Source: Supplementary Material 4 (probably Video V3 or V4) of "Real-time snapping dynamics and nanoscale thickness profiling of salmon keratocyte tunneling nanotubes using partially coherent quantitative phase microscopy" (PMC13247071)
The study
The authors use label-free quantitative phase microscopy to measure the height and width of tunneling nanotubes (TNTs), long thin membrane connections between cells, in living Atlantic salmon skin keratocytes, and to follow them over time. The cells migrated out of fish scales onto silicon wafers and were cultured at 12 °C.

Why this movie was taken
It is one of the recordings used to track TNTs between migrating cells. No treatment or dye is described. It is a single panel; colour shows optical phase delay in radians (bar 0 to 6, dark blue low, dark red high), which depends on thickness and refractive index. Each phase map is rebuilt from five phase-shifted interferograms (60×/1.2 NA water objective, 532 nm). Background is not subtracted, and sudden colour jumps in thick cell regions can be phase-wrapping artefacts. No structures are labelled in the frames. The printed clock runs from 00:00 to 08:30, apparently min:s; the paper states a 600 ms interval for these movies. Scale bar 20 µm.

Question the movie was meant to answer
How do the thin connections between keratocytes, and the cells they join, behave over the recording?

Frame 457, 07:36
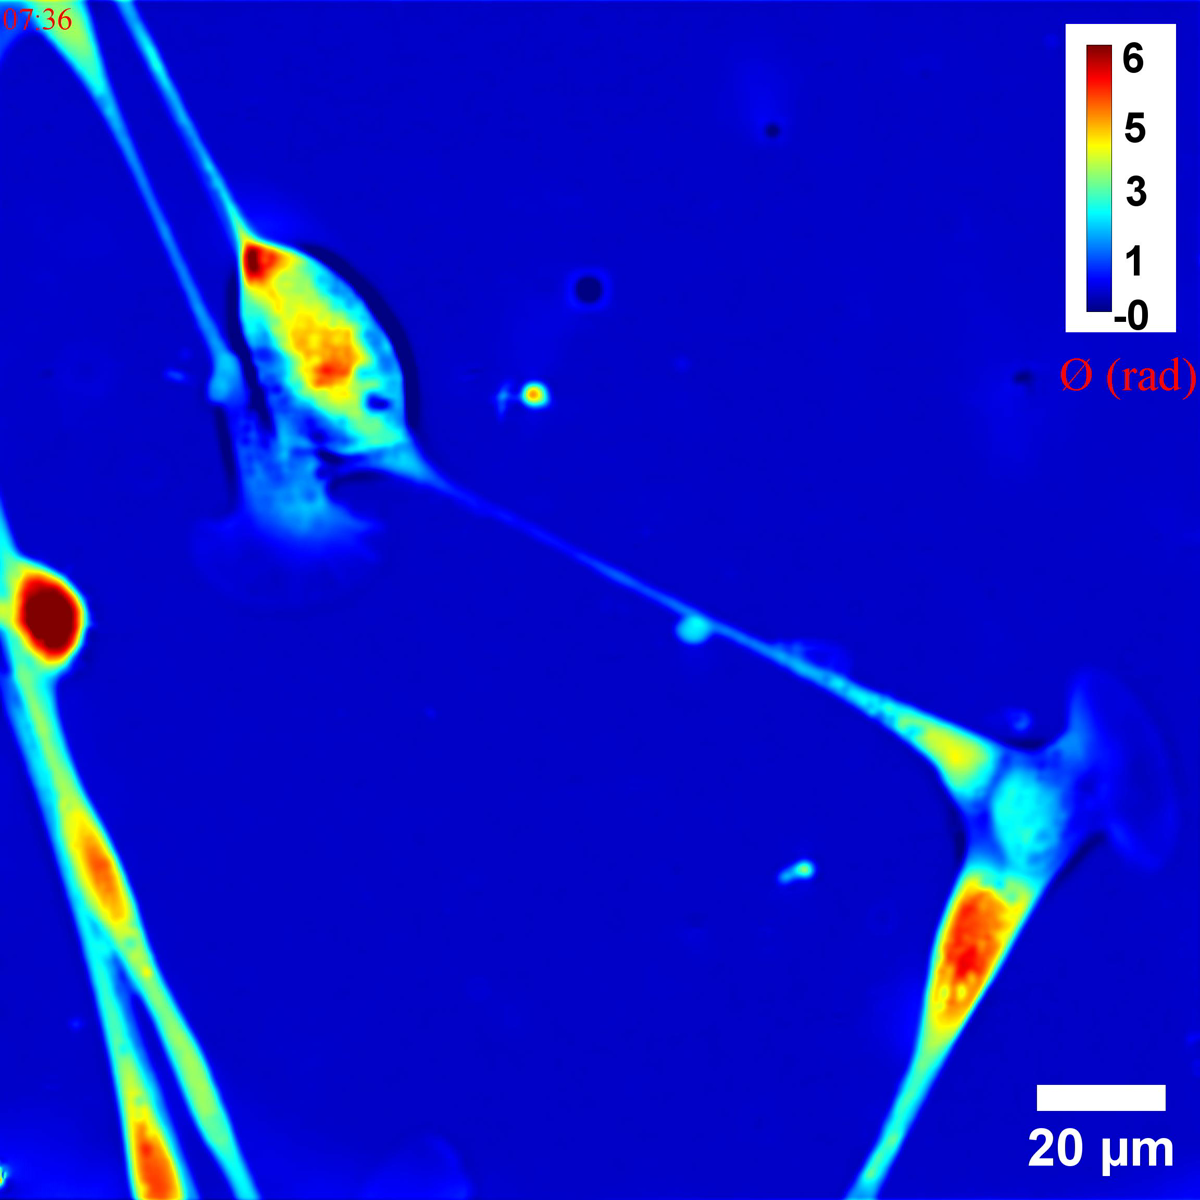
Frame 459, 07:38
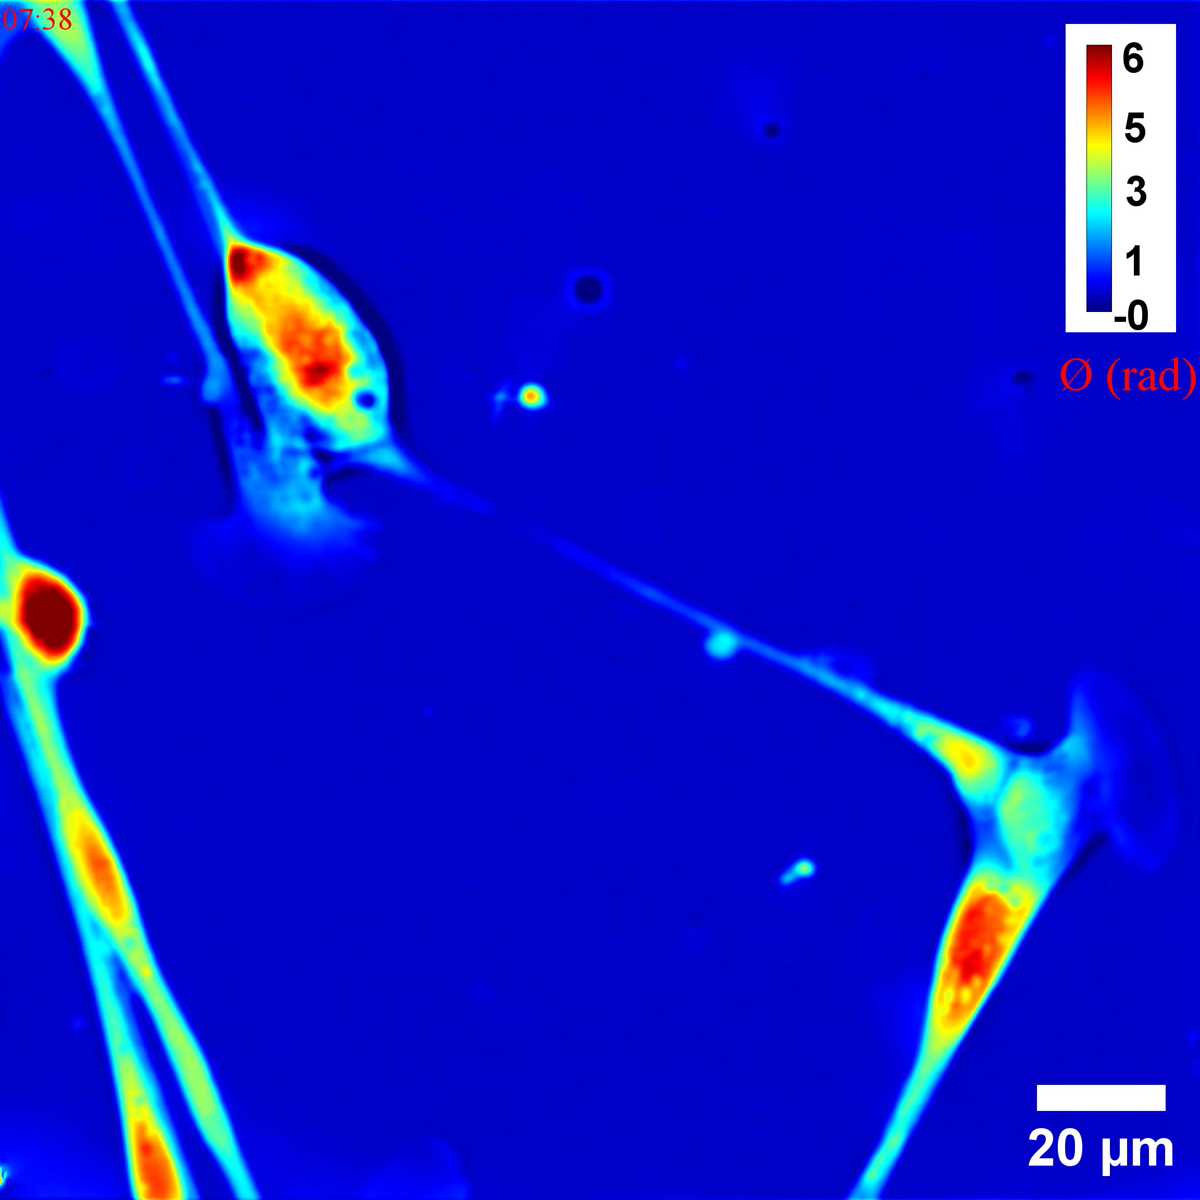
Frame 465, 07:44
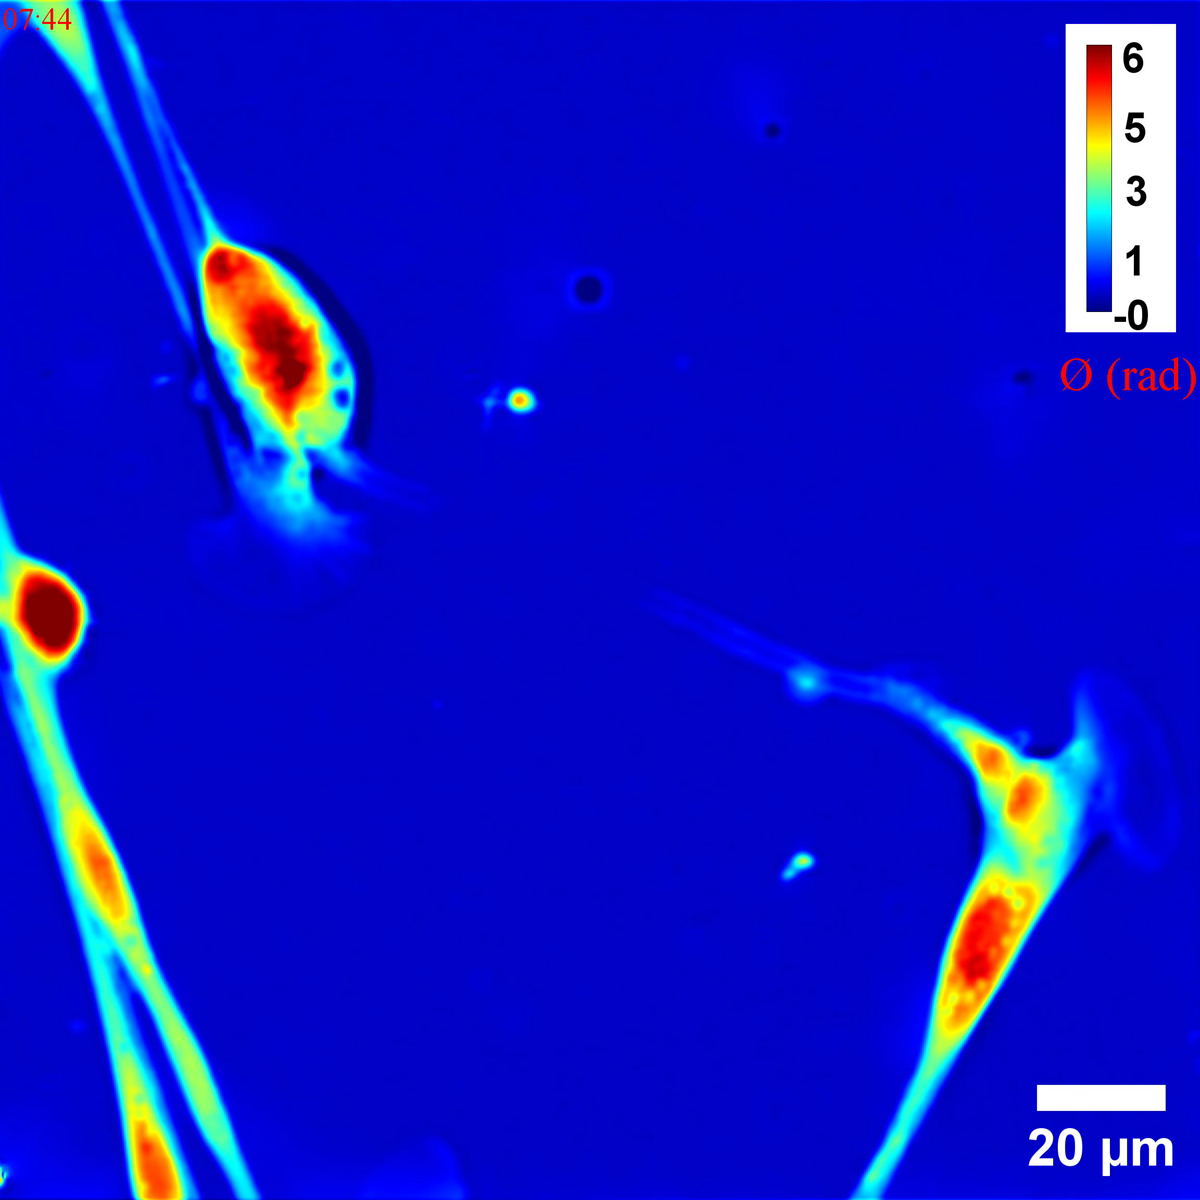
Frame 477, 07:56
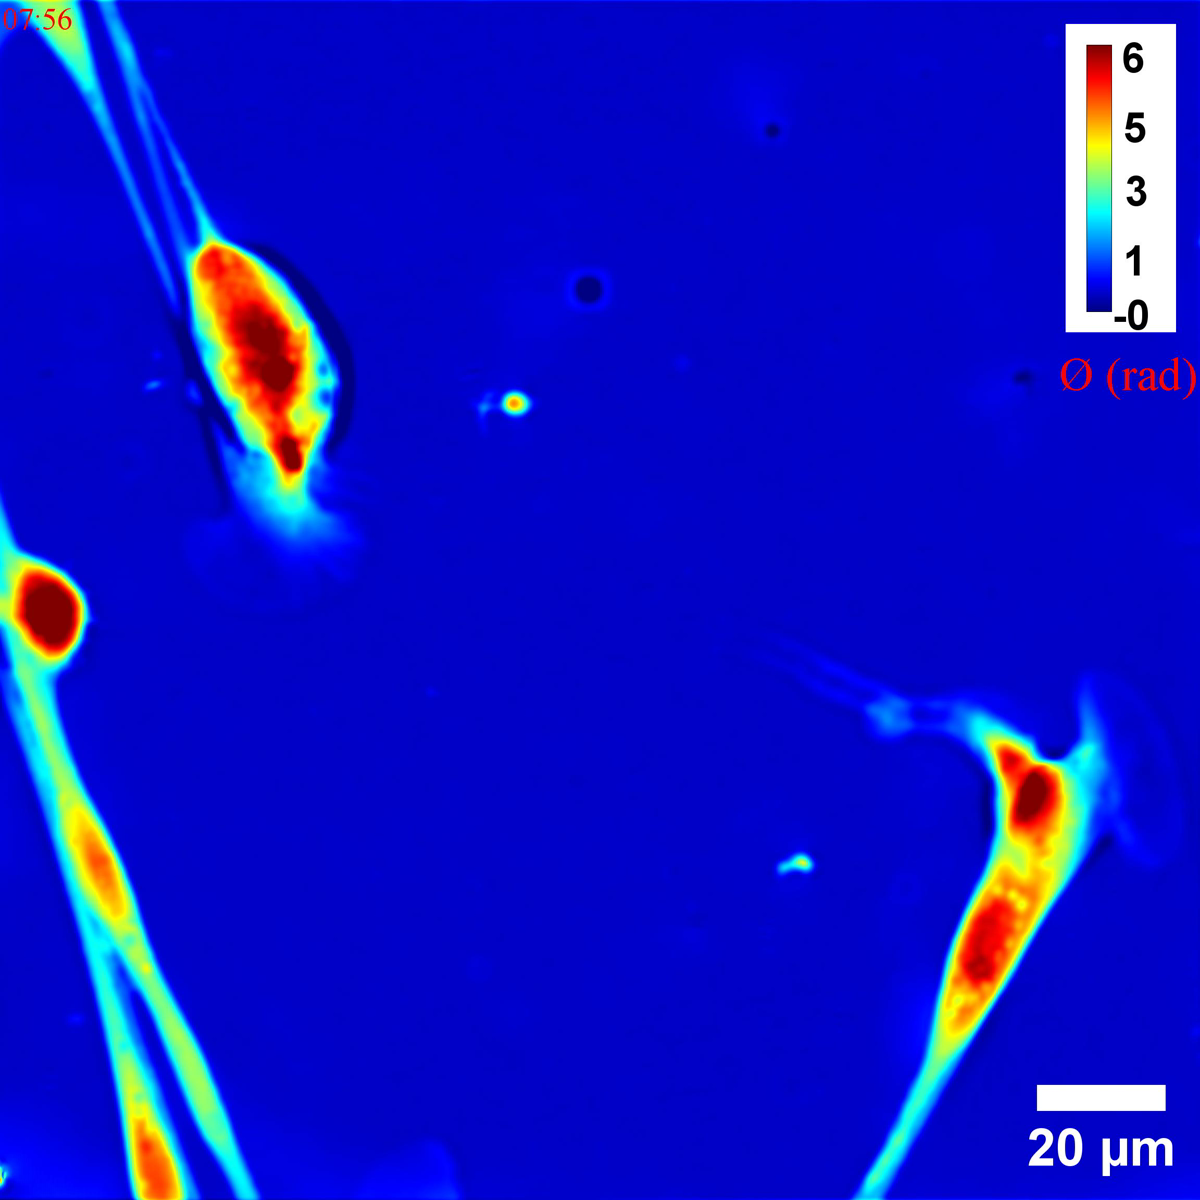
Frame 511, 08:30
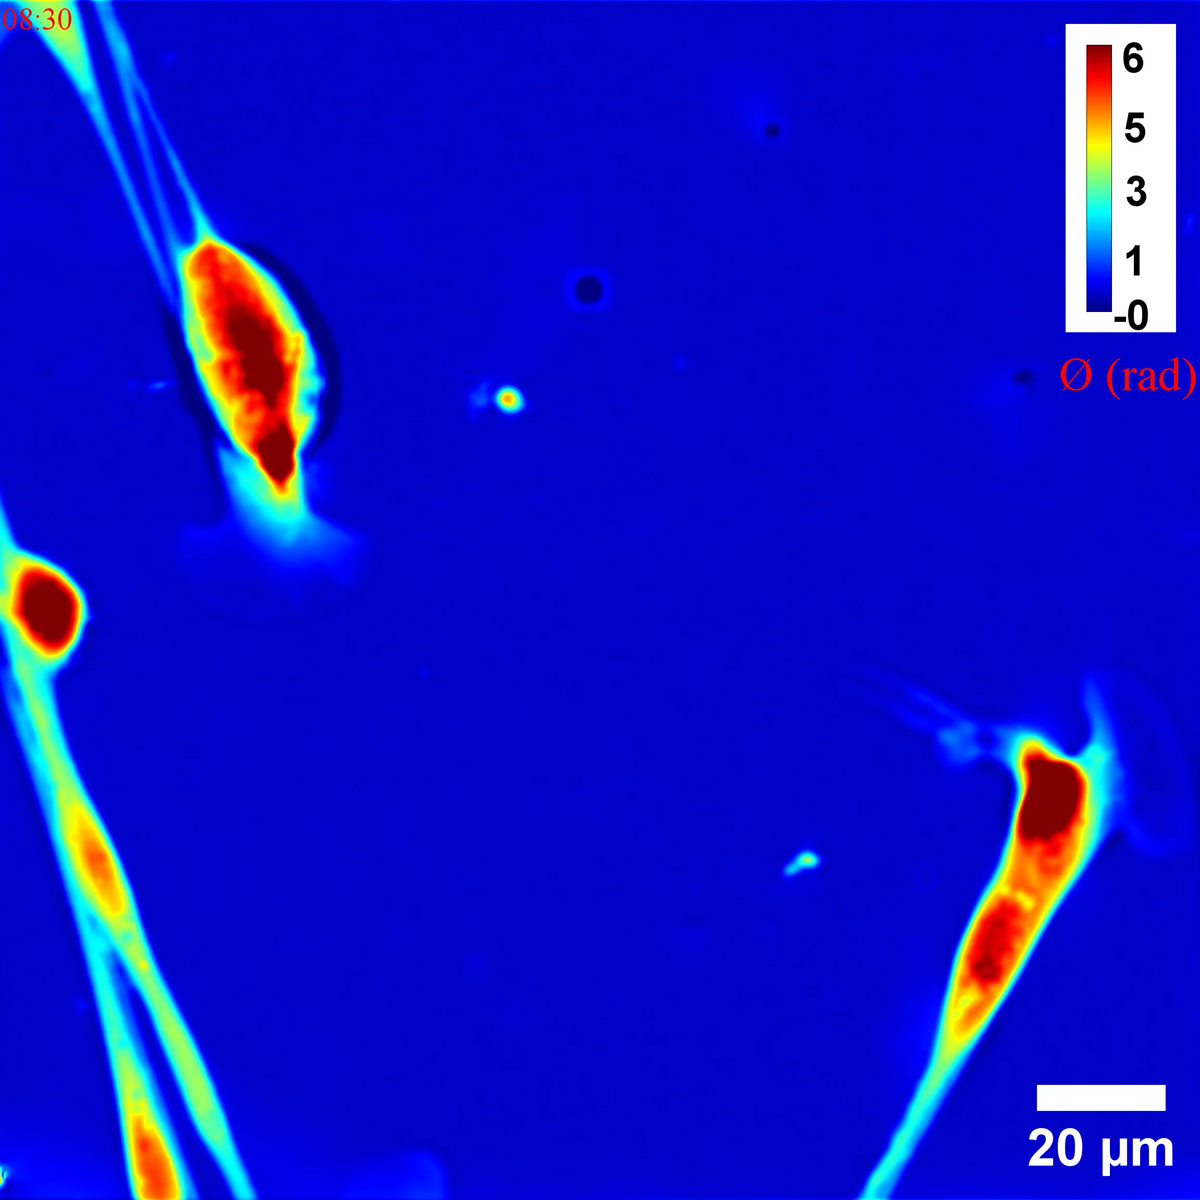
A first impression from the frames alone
Both separated cells keep thickening after the fast recoil is over. The upper body gains phase from 07:38, and by 07:44 its centre is high; it and the ridge into the sheet keep rising to 08:30 although the body has nearly stopped moving. The lower cell's mass at the arm base likewise grows and fuses over the same tens of seconds. The spindle cells show no such rise. Passive recoil should be fastest first and then stop, so sustained thickening in both partners suggests an active response. One possibility is that rupture wounds the membrane and calcium entry triggers myosin contraction in both cells; loss of tension could also release contraction without any wound. The notes report a rise in summed phase that reshaping alone does not explain, so inflow from outside the view or an optical error in steep, thick bodies must also be considered.

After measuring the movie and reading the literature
Cells shorten and thicken when their tether snaps
In one recorded break, the two fish skin cells joined by a thin thread both began to pull in and thicken within the same second as the thread went slack, largely in step with a recoil that itself lasted tens of seconds, so the movie does not show a separate active response.

No test of mechanism was possible: this file has no calcium or myosin reporter, no inhibitor and no raw holograms. What follows concerns one break and the two cells it separated.

Two salmon keratocytes are joined by a long, tight thread that breaks late in the movie. The first reader saw both bodies thicken afterwards and argued that, since passive recoil should already have stopped, the response was probably active. The thickening is there in 2 of 2 cells. The argument mostly fails when the recoil is measured.

Colours were converted back to phase. Background never shifts, and the unconnected spindle and round cells fall by 3-4%. Summed phase rises about 1.5-fold in the upper cell and 1.4-fold in the lower, while the upper outline retracts and the lower arm collapses into a dense mass at its base.

Both cells start at frame 457, two frames earlier than reported, just as the bead on the thread starts to move and the thread fades. The recoil is slow: bead travel has a time constant of 14 s and reaches 90% only after 37 s. The lower cell's phase sum, at 11 s, does not outlast it. In the last 20 s that sum is flat while the bead still moves.

The upper cell is less clear. Its phase sum (16 s) lags its own edge (10 s), and its area has nearly settled by 9 s. The lower cell's near-saturated region also spreads to the end. These leave room for a slow contraction.

The simplest account is release of tension shared through the thread, with each cell shortening towards its remaining anchorage. This cause is inferred. Existing myosin tone may help. Nothing specifically points to a wound or calcium signal.

The size of the gain needs caution. Integrated phase should be conserved when a cell merely changes shape, yet the whole field gains 19% without matching inflow. The paper reports a depth of focus near 1.3 um and unwrapping failures in thick regions, so much of the excess, including some of the upper cell's lag, may be optical. In MOESM6 the arm base thickens after a break but its summed phase does not rise; an edge-cut cell in MOESM5 brightens around its break, starting before the gap is visible. Three other movies were viewed but not measured.

In the text and the figures opened, the paper measures only the thread. Rounding after loss of anchorage and load-driven nanotube breakage are known. What is left is one two-sided example of a known kind.

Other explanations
A. Contraction newly triggered by loss of tension, about 20%. For: 10-16 s time course; upper phase sum lagging its edge; a ridge at the upper body-sheet junction that jumps at 463-464 and peaks near 480; growing near-saturated area in the lower cell. Against: lower-cell sum is no slower than the bead, no delayed second retraction; the ridge may be mass moving into the patch.
B. Membrane wound and calcium entry driving myosin, about 3%. For: a break could wound. Against: both cells respond in the first frame of slackening, before a visible gap. No reporter, so untested.
C. Contraction first, breaking the thread, about 4%. For: brightening precedes a visible gap here and in MOESM5. Against: here the bead moves and the thread fades at the same onset, simultaneous in both cells; 1-s frames cannot resolve the order.
D. Purely optical, no true thickening, about 3%. For: phase sum not conserved. Against: retraction of outlines and collapse of the lower arm. As an explanation of the SIZE of the rise, optical error is likely.
E. Inflow from outside the view: unlikely. Tail strip does not thin; supplying the lower gain would need roughly 90 um of tail to enter in 30 s (calculation). Flow in the tail was not tracked.

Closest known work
Nearest opened: PMC10165398, Dynamics of cell rounding during detachment (selected passages): loss of anchorage makes interphase HeLa cells round up with actomyosin-dependent remodelling. Same: losing a mechanical hold leads to cell shape change. Differs: enzymatic detachment over minutes. Left as new: one example, over seconds, of both partners of a snapped thread followed at once by phase imaging.
PMC9551289, nanotube mechanics in HEK293 (opened, selected passages): nanotubes carry axial load from moving cells and break more when cells separate faster than about 0.5 um/min. Differs: cell-body response not found in the passages read.
PMC9730121 (abscission review) and PMC6050267 (keratocyte stress fibres): title and opening only.
Five searches gave no paper with both bodies followed after a nanotube snap; a limited search.

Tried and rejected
Display rescaling or splice: rejected. Delayed start of thickening: rejected, same-frame onset at 1-s resolution. Sustained rise after recoil: rejected for the lower cell's sum; only weakened for the upper cell, whose sum lags its edge. Inflow: unlikely. Threshold-70 connected masks dropped because parts merged in and out, giving false area jumps. Fixed patches mislead because material moves through them: the lower soma patch falls sharply after the break and then recovers. MOESM6 after about frame 244 is unusable, as the cell leaves its box.

